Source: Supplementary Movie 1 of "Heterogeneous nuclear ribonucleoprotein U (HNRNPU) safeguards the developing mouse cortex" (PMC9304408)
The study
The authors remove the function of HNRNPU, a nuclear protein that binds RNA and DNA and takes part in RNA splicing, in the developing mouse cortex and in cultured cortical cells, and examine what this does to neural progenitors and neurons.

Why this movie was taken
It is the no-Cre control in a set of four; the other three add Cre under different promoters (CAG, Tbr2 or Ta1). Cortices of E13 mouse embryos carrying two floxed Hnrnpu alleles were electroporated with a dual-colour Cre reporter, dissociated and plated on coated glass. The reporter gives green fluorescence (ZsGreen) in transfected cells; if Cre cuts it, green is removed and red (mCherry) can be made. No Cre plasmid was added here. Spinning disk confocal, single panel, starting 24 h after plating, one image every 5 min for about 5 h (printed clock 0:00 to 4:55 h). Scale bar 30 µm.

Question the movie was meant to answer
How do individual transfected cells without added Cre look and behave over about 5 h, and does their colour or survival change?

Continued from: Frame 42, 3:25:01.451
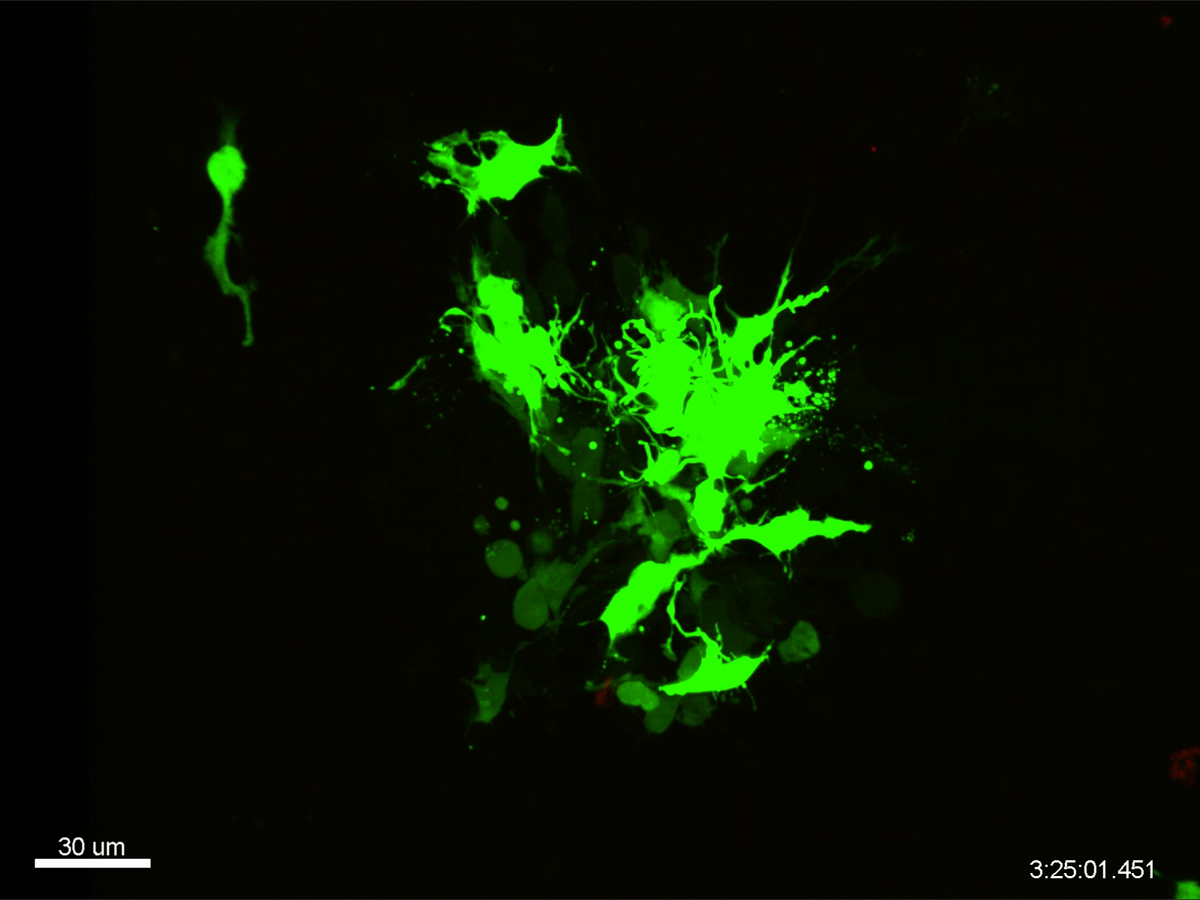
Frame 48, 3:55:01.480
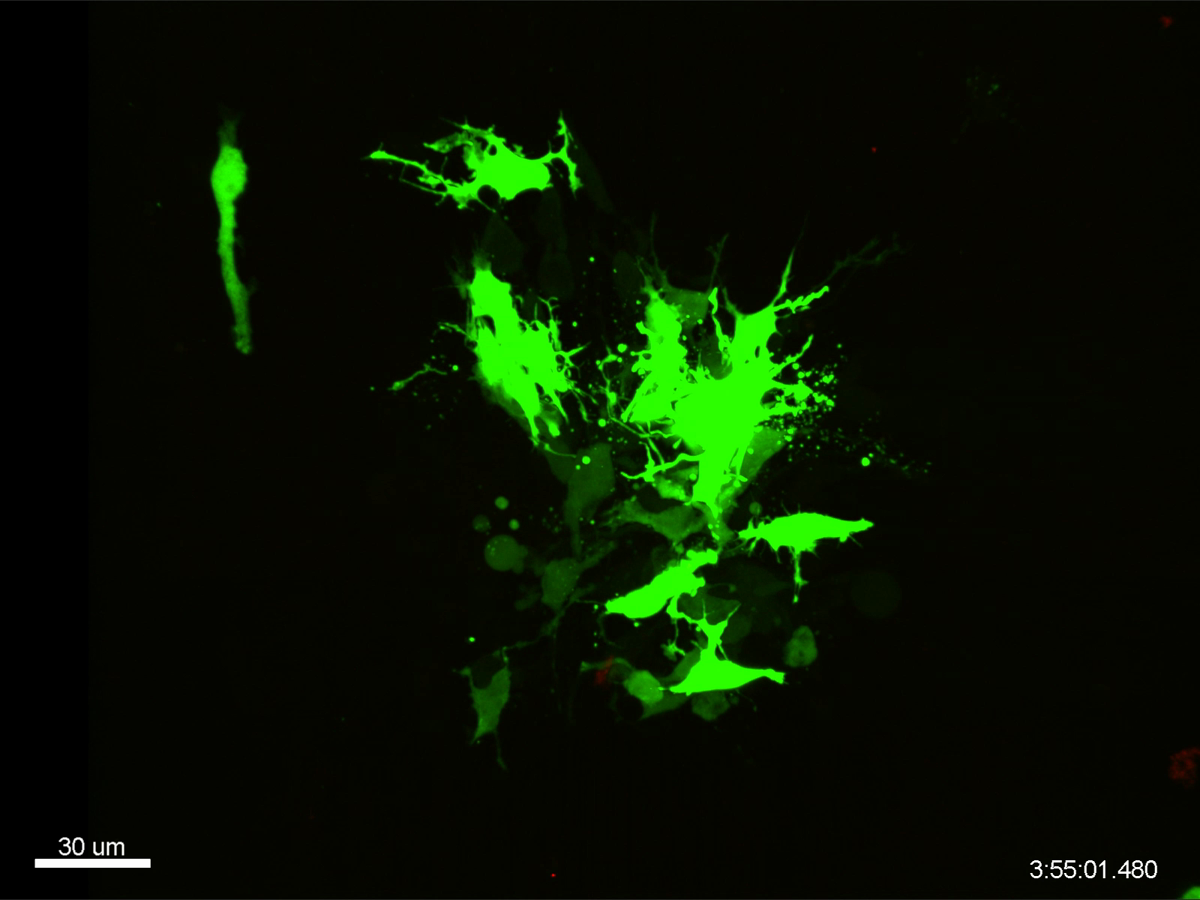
Survivors resume branching, so the simplification I described at 3:25 was temporary. The lower wedge-shaped cell builds a stout, branched upper process by 3:40 and is three-pointed by 3:55. The right-edge cell loses its visible link to the cluster's centre and regrows a side branch. The many-armed cell sends out a new process about 12 µm beyond its former edge, mostly after 3:45, probably by actin protrusion.

The solitary cell's swelling spreads into a straighter, thicker process as its soma becomes more tapered. This suggests redistributed cytoplasm or altered tension; the soma advances too little to call it migration.

Adhesion also recovers. The rounded bright cell below the mass elongates and merges with it from about 3:35, while a dim cell at the lower left becomes bipolar. Loss continues, though: one of two touching dim spheres is present at 3:45 and gone at 3:50 without visible daughters. A blurred body is clearest at 3:45, a few micrometres from where a cell vanished by 3:00, and gone by 3:55; it could be a detached cell or remnant above the focal plane, so detachment may explain some losses. The left group's apparently severed tip now almost rejoins it through a thin strand, weakening my fragmentation reading. No ZsGreen cell visibly gains mCherry.

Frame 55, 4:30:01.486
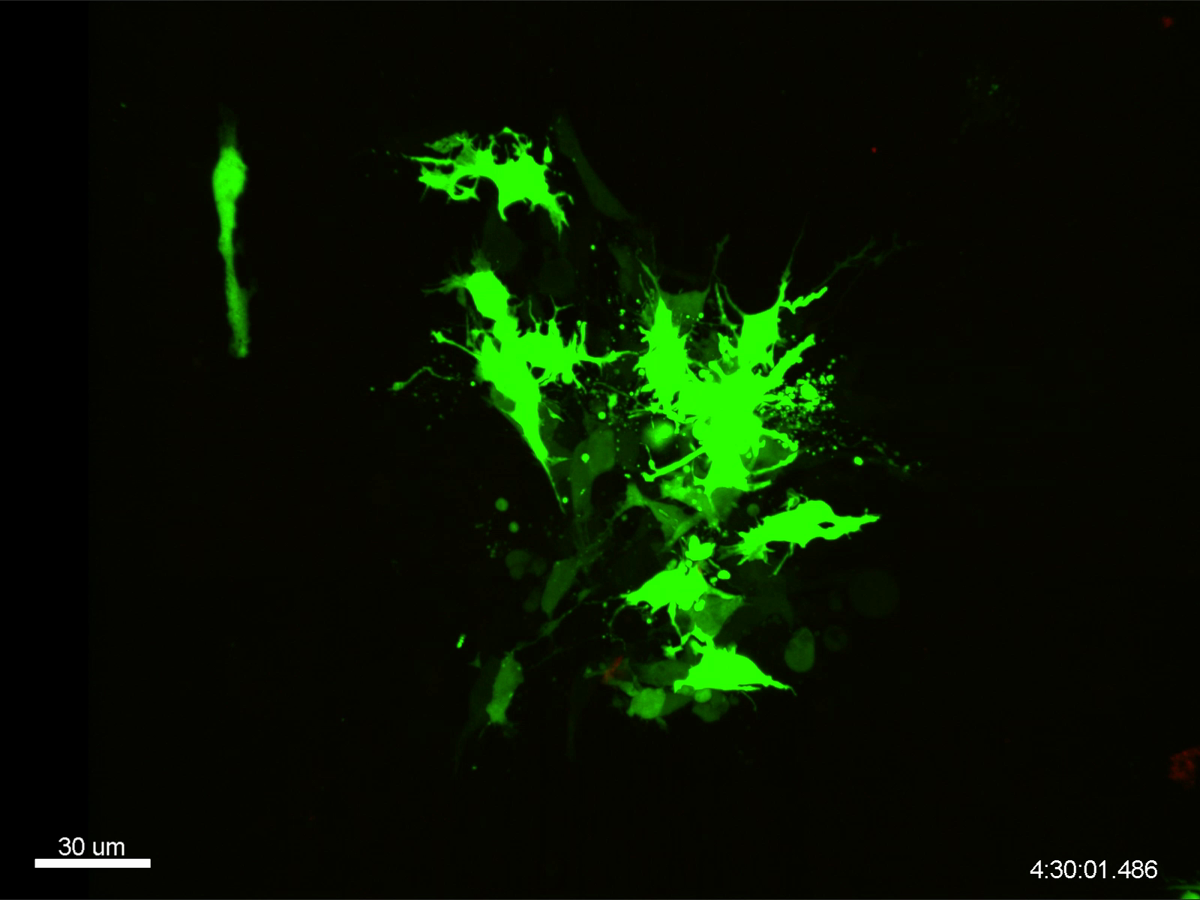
Survivors keep exchanging one set of protrusions for another, now with more retraction. The many-armed cell's long outward process reaches its limit at about 4:00 and then withdraws by about 15 µm, mostly between 4:15 and 4:30, so it was not stabilised. The right-edge cell reabsorbs its side branch by 4:25. The lower cell pulls in its side arms by 4:05–4:10, then re-extends one tip by 4:30.

The left group does the reverse: its lower end draws out into a tapering process from about 4:10, its upper cell briefly spreads a thin, lamellipodium-like sheet around 4:20–4:25, and new arms reach toward the brightest mass. Contact there cannot be confirmed.

Loss continues, as a dim round cell left of the cluster's centre vanishes between 4:05 and 4:10 without visible daughters. The long bright cell above the lower cell, which had built the straight process toward the mass, now comes away from it; rounded lobes bulge from that end from about 4:00 and some look separated by 4:15, possibly early blebbing or break-up of the process. The solitary cell's soma stays put. No ZsGreen cell visibly gains mCherry.

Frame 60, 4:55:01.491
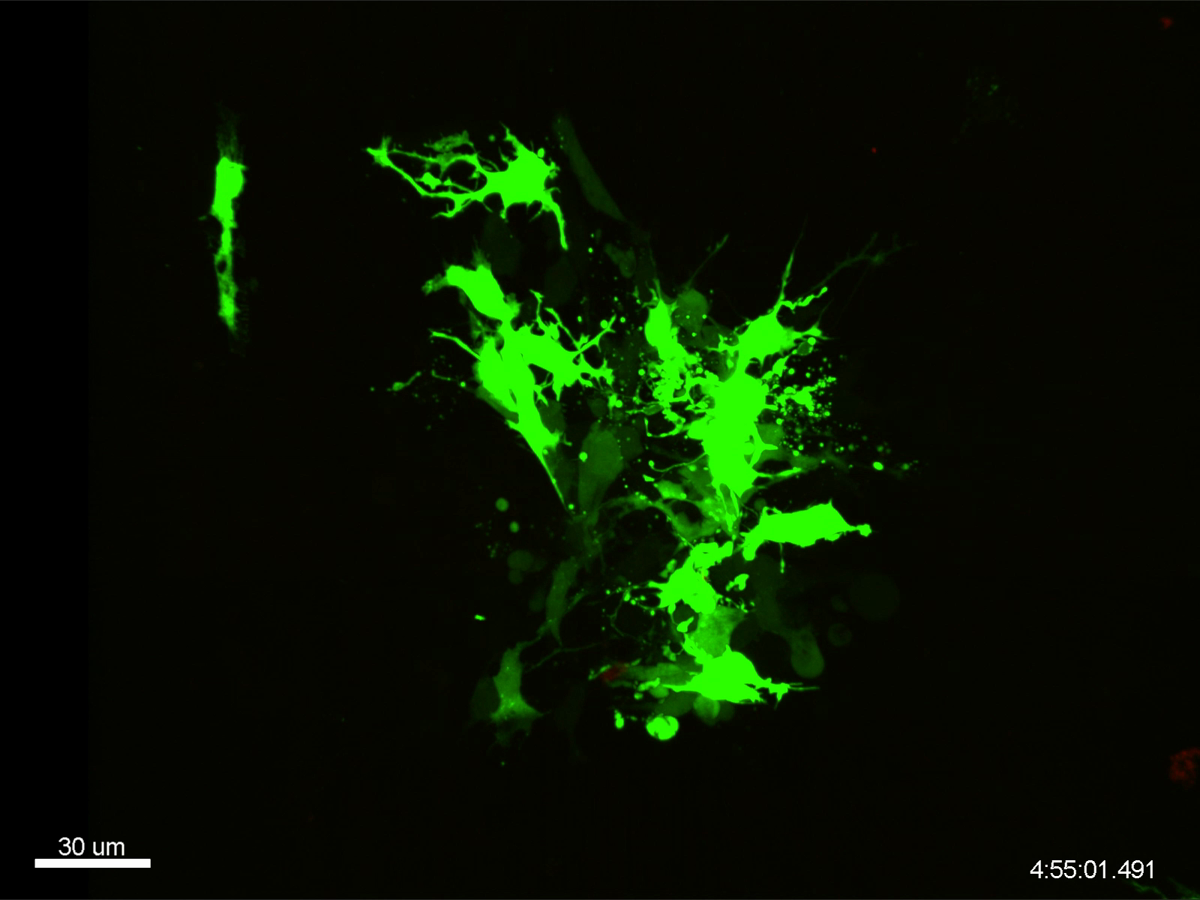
One transfected cell now shows the movie's clearest apoptosis-like sequence. The dim cell under the lower bright cell breaks into rounded lobes at 4:35–4:40, then gathers by 4:45 into a few smooth, brighter bodies that persist to 4:55. This fits contractile blebbing followed by shrinkage, but no caspase or DNA marker confirms it, and stressed neuronal cell lines can recover from profound blebbing (PMC10329692). Just above, the long bright cell with lobes becomes ragged and perforated by 4:55, with beads scattered around it, so it is probably fragmenting too. A round, blurred body against the brightest mass vanishes between 4:40 and 4:45; because it was out of focus, it may be a detached cell drifting away. Parts of the mass's left side also break into beads.

Survivors still remodel. The many-armed cell regrows its outward process by more than 10 µm, mostly by 4:40, ending in a small spread tip, so its earlier retraction was reversible; it also drives a second arm toward the cluster. The dim lower-left cell spreads a broad foot, probably through new adhesion. The solitary cell loses its oval soma, while its process shortens and becomes ragged with gaps at 4:55, from either contraction or early damage.

No ZsGreen cell visibly converts to mCherry over about 5 h, as expected without Cre, but survival is clearly incomplete; the Cre movies must be judged against this background loss.

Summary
Dissociated E13 cortical cells, cut off from their radial scaffold, hold on to coated glass and to each other, and their shape depends on continually remade adhesions and cytoskeleton. With both floxed Hnrnpu alleles presumably intact, many cells kept remodelling for the whole movie. The lower cell became multipolar by 1:35, compact at 3:00, wedge-shaped by 3:25 and branched again by 3:55. A process about 30 µm long grew from the brightest mass from 2:25, faded to a thread by 3:00 and thickened again at its base by 3:25. The many-armed cell extended, withdrew and regrew its outward process by 11–15 µm each time between 3:40 and 4:55. The solitary cell barely translocated.

In parallel, cells were lost from the first minutes. Several were round and then vanished between consecutive frames, as at 0:15, 0:35, 1:35 and 2:25, probably through membrane rupture or detachment. Others beaded, one fragmented into lobes between 4:35 and 4:55, resembling apoptosis, and a long bright cell above it broke up from about 4:00. I saw no division.

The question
The movie answers the colour part fairly clearly: no ZsGreen cell visibly gained mCherry between 0:00 and 4:55, as expected without Cre. In the CAG-Cre and Tbr2-Cre movies of the same set, by contrast, mCherry fills whole cells from the first frame. Saturated ZsGreen could hide weak mCherry in the brightest cells, and the reporter reports Cre activity, not HNRNPU protein.

It answers behaviour and survival only partly. Transfected cells remain motile in their processes and change shape within minutes (1:35, 2:40, 3:55), yet about eleven cells disappear (0:15, 0:20, 0:35, two at 1:35, 1:55, 2:25, 3:00, 3:15, 3:50 and 4:10). Survival therefore does change without Cre. One crowded field cannot give a reliable death rate or cell-type identity, and disappearance may include detachment.

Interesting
1. Rounded cells often vanished within one 5-min interval, whereas one blebbed gradually (4:35–4:55). Cells may be lost in more than one way. Blurred bodies near lost or crowded cells (3:45; 4:30–4:40) suggest that some lift off the glass. I am confident of the two time courses, but not of the mechanisms. Faster z-stack imaging with a caspase-3/7 sensor, a membrane-impermeant DNA dye and transmitted light would separate apoptosis, rupture and detachment.

2. ZsGreen rose in some cells: the solitary and right-edge cells nearly doubled in brightness by 1:00 and reached saturation by about 2:30, and the pair lost at 1:35 brightened until it vanished. A dim companion cell dimmed slightly over the same time, so brighter illumination does not explain it. Reporter protein may still be accumulating; contraction, thickening or focus could contribute. I am moderately sure. Unsaturated z-stacks with a volume marker, and a translation block, would test this and whether reporter load predicts death.

3. The many-armed cell regrew a process near one it had withdrawn (4:15–4:55). Residual adhesive membrane or a persistent cortical site could guide regrowth. The regrowth is clear, but guidance is speculative. Imaging actin, microtubules and adhesion proteins on micropatterned substrates, with many repeats, would show whether reuse exceeds chance.

